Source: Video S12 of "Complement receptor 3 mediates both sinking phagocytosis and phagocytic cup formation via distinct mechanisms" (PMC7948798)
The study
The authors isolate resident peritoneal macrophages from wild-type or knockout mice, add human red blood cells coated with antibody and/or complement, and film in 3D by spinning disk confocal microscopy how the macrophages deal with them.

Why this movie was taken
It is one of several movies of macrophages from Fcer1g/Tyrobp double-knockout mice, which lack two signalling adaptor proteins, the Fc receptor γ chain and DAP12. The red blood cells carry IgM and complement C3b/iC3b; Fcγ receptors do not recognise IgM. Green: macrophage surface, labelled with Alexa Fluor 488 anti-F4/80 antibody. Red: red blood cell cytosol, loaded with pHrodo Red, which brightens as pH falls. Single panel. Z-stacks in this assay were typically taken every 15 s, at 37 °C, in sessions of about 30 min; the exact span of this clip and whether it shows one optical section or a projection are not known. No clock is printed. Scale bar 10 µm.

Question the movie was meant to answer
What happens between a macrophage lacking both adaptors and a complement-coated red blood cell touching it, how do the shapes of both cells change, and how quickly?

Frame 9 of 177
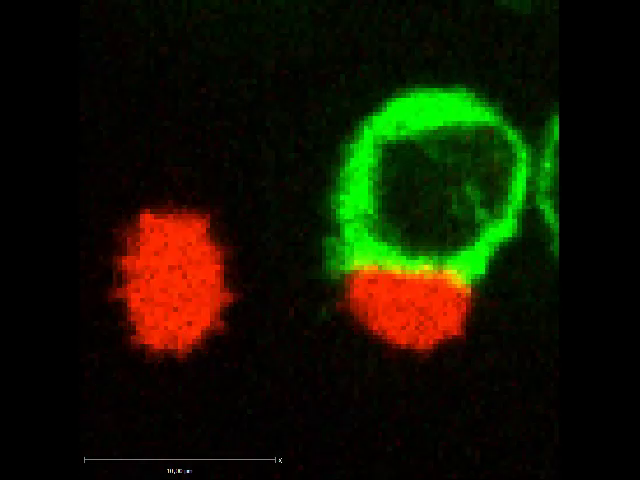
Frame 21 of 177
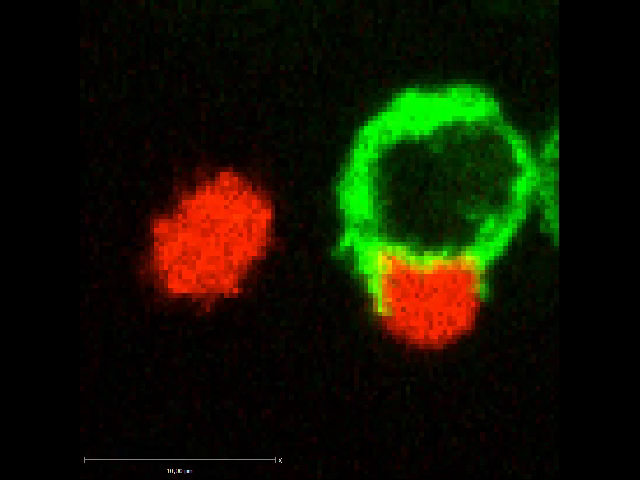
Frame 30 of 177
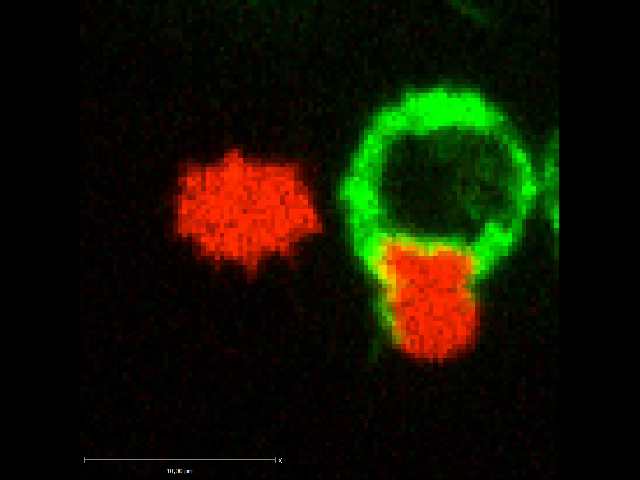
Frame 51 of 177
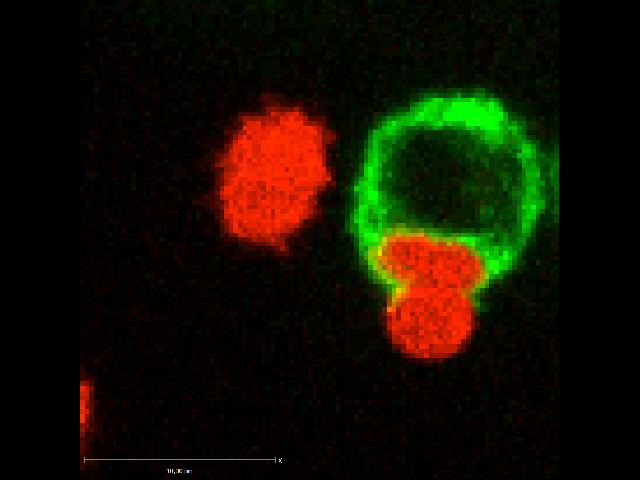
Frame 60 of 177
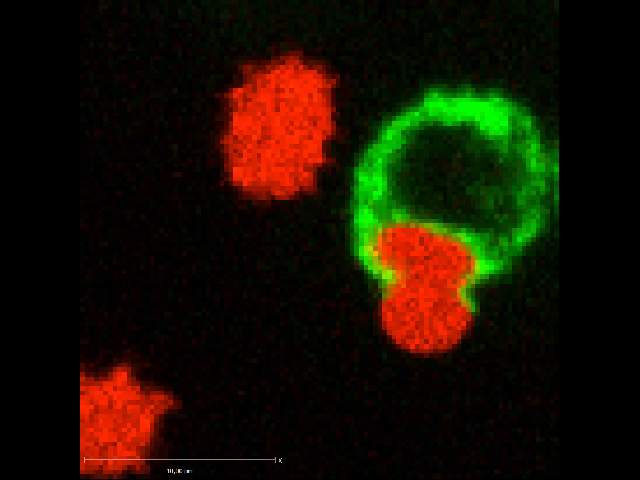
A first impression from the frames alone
The collar may run over the face of the neck as a nearly complete ring, in a bite-like posture that resolves into whole-cell uptake. When the neck is tightest, pHrodo across it looks dimmer than in either lobe, as though collar membrane or the neck's edge shares the optical section. The collar would then enclose much of the neck in three dimensions rather than notch it at two points. The shape resembles the start of trogocytosis (biting off a piece), yet the neck holds at about 3.6 µm, reopens after frame 78 and the red cell goes in whole. Inference: the macrophage may pass through a state from which it could bite or swallow, and the red cell membrane or skeleton resists scission.

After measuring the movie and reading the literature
Green band crosses a squeezed red cell's waist
In one macrophage, for two of 60 time points, a faint band of macrophage membrane crosses the waist of the red cell it is squeezing in; this fits a collar lying over the waist and caught by the optical slice, and nothing in the movie shows an attempted bite.

First, what could not be tested. Whether the collar is a closed ring needs the z-stacks, and whether the macrophage was trying to bite needs a red-cell membrane label. Neither is available, so those parts stay untested.

A macrophage lacking both adaptors draws a complement-coated red cell through a hole narrower than the cell, making an hourglass. The clip is 60 sections 15 s apart, so frames 36-41 are two time points. In this one cell, at 2 of 34 time points measured, a green band crosses the waist: 22-24 grey levels after crosstalk removal, against about zero in the outer lobe, the same waist at frame 64 and a free red cell. The reported dimming of pHrodo is not significant; the look is mainly green mixed into red. The waist is 3.65-3.75 µm, 80-90% of the outer lobe's width, reopens after frame 82, and the red cell enters with no fragment seen in this section.

What makes the band? The likeliest account, about 65%, is a collar over at least one face of the waist, grazed by a slice slightly off centre. The red cell's section shrinks briefly at frame 37, and in one S8 cell the band is present at 25 of 56 time points and stronger when the section is smaller. The figure's 3D view of what appears to be this cell shortly afterwards shows green across the visible side. Other measurements go against this. The macrophage's section shows no matching step, mean red in S8 shows no relation, and the band also goes with a narrower neck in S8. In S12 the two band time points are the two narrowest. So brief real tightening remains possible, about 20%. Against tightness as the cause, S11, the same genotype, tightens to 2.59 µm with no band at 0 of 19 time points, though it is a different cell.

So the collar running over the face of the neck is likely for one side in one cell; 'nearly complete ring' is not shown; and 'could bite or swallow' with resistance to scission has no support here.

The paper already reports the narrow orifice and hourglass in these cells, and pinched-off tips in IgG uptake. Constriction rings with attempted partial eating are in PMC8585483, sever-or-engulf choices in PMC3022777, and tension as the switch in PMC12716991. What is left is a small, unplotted detail in one cell that the original z-stacks could settle.

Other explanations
(a) Brief real tightening of a ring. FOR: the two band time points are the two narrowest of 34, and S8 shows the same trend. AGAINST: only 0.05-0.3 µm narrower than other necks without a band (3.80 µm at frame 70, 3.96 at 79); S11 at 2.59-3.69 µm has none in 18 of 18. S11 is another cell, so this is not excluded. About 20%. It is not in itself an attempted bite.
(b) A flap or ruffle crossing one face, not a ring. FOR: the left lip runs further than the right and the band shifts towards the macrophage body. AGAINST: it spans lip to lip. About 13%; needs z.
(c) Crosstalk or noise. AGAINST: waist 22-24 against about zero in lobes and free cells. Under 2%.
(d) A state poised to bite or swallow, with the red-cell skeleton resisting scission. Not tested by anything here; it is a reading of (a), not a further option.

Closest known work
Nearest: PMC7948798 (source, opened): same cells, same hourglass through a narrow orifice; pinched tips in IgG uptake. Left as new: the transient band and the neck widths in 1 cell.
PMC8585483 (opened, passages): ring-like constriction in 3D, dumbbell-shaped soft targets, attempted partial eating (~14%), popping, sudden completion; cites red cells squeezed by two macrophages. Differs: IgG gel particles.
PMC3022777 (opened, passages): Dictyostelium cups at the neck of hourglass yeast sever it, engulf the whole or release it. Differs: neck pre-exists.
PMC12716991 (opened, passages): target tension switches macrophages between trogocytosis and phagocytosis. Differs: antibody, cell lines and vesicles.
PMC8191298 (commentary, opened, passages): repeats squeezing into hourglass shapes.
PMC8616307 (listing only): trogocytosis in unicellular eukaryotes.

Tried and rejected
Dim pHrodo: not significant in blocks. Band as a marker of tightness: against it across cells (S11) but for it within S12 and S8, so not settled. An earlier draft called S8 frames 102-120 neighbouring time points; they are about 1 min apart (a check gives 115 changes in 173 frames), so all 56 were then measured. Mean red as a focus proxy: no relation. The S8 cell is near the section's edge and its first time points are poorly segmented. PCA neck measure failed at S12 frame 25 and S11 frame 195; unused. A check ended in a memory error after its S12 numbers. The S13 remnant by the second red cell was not resolved as fragment or cup.

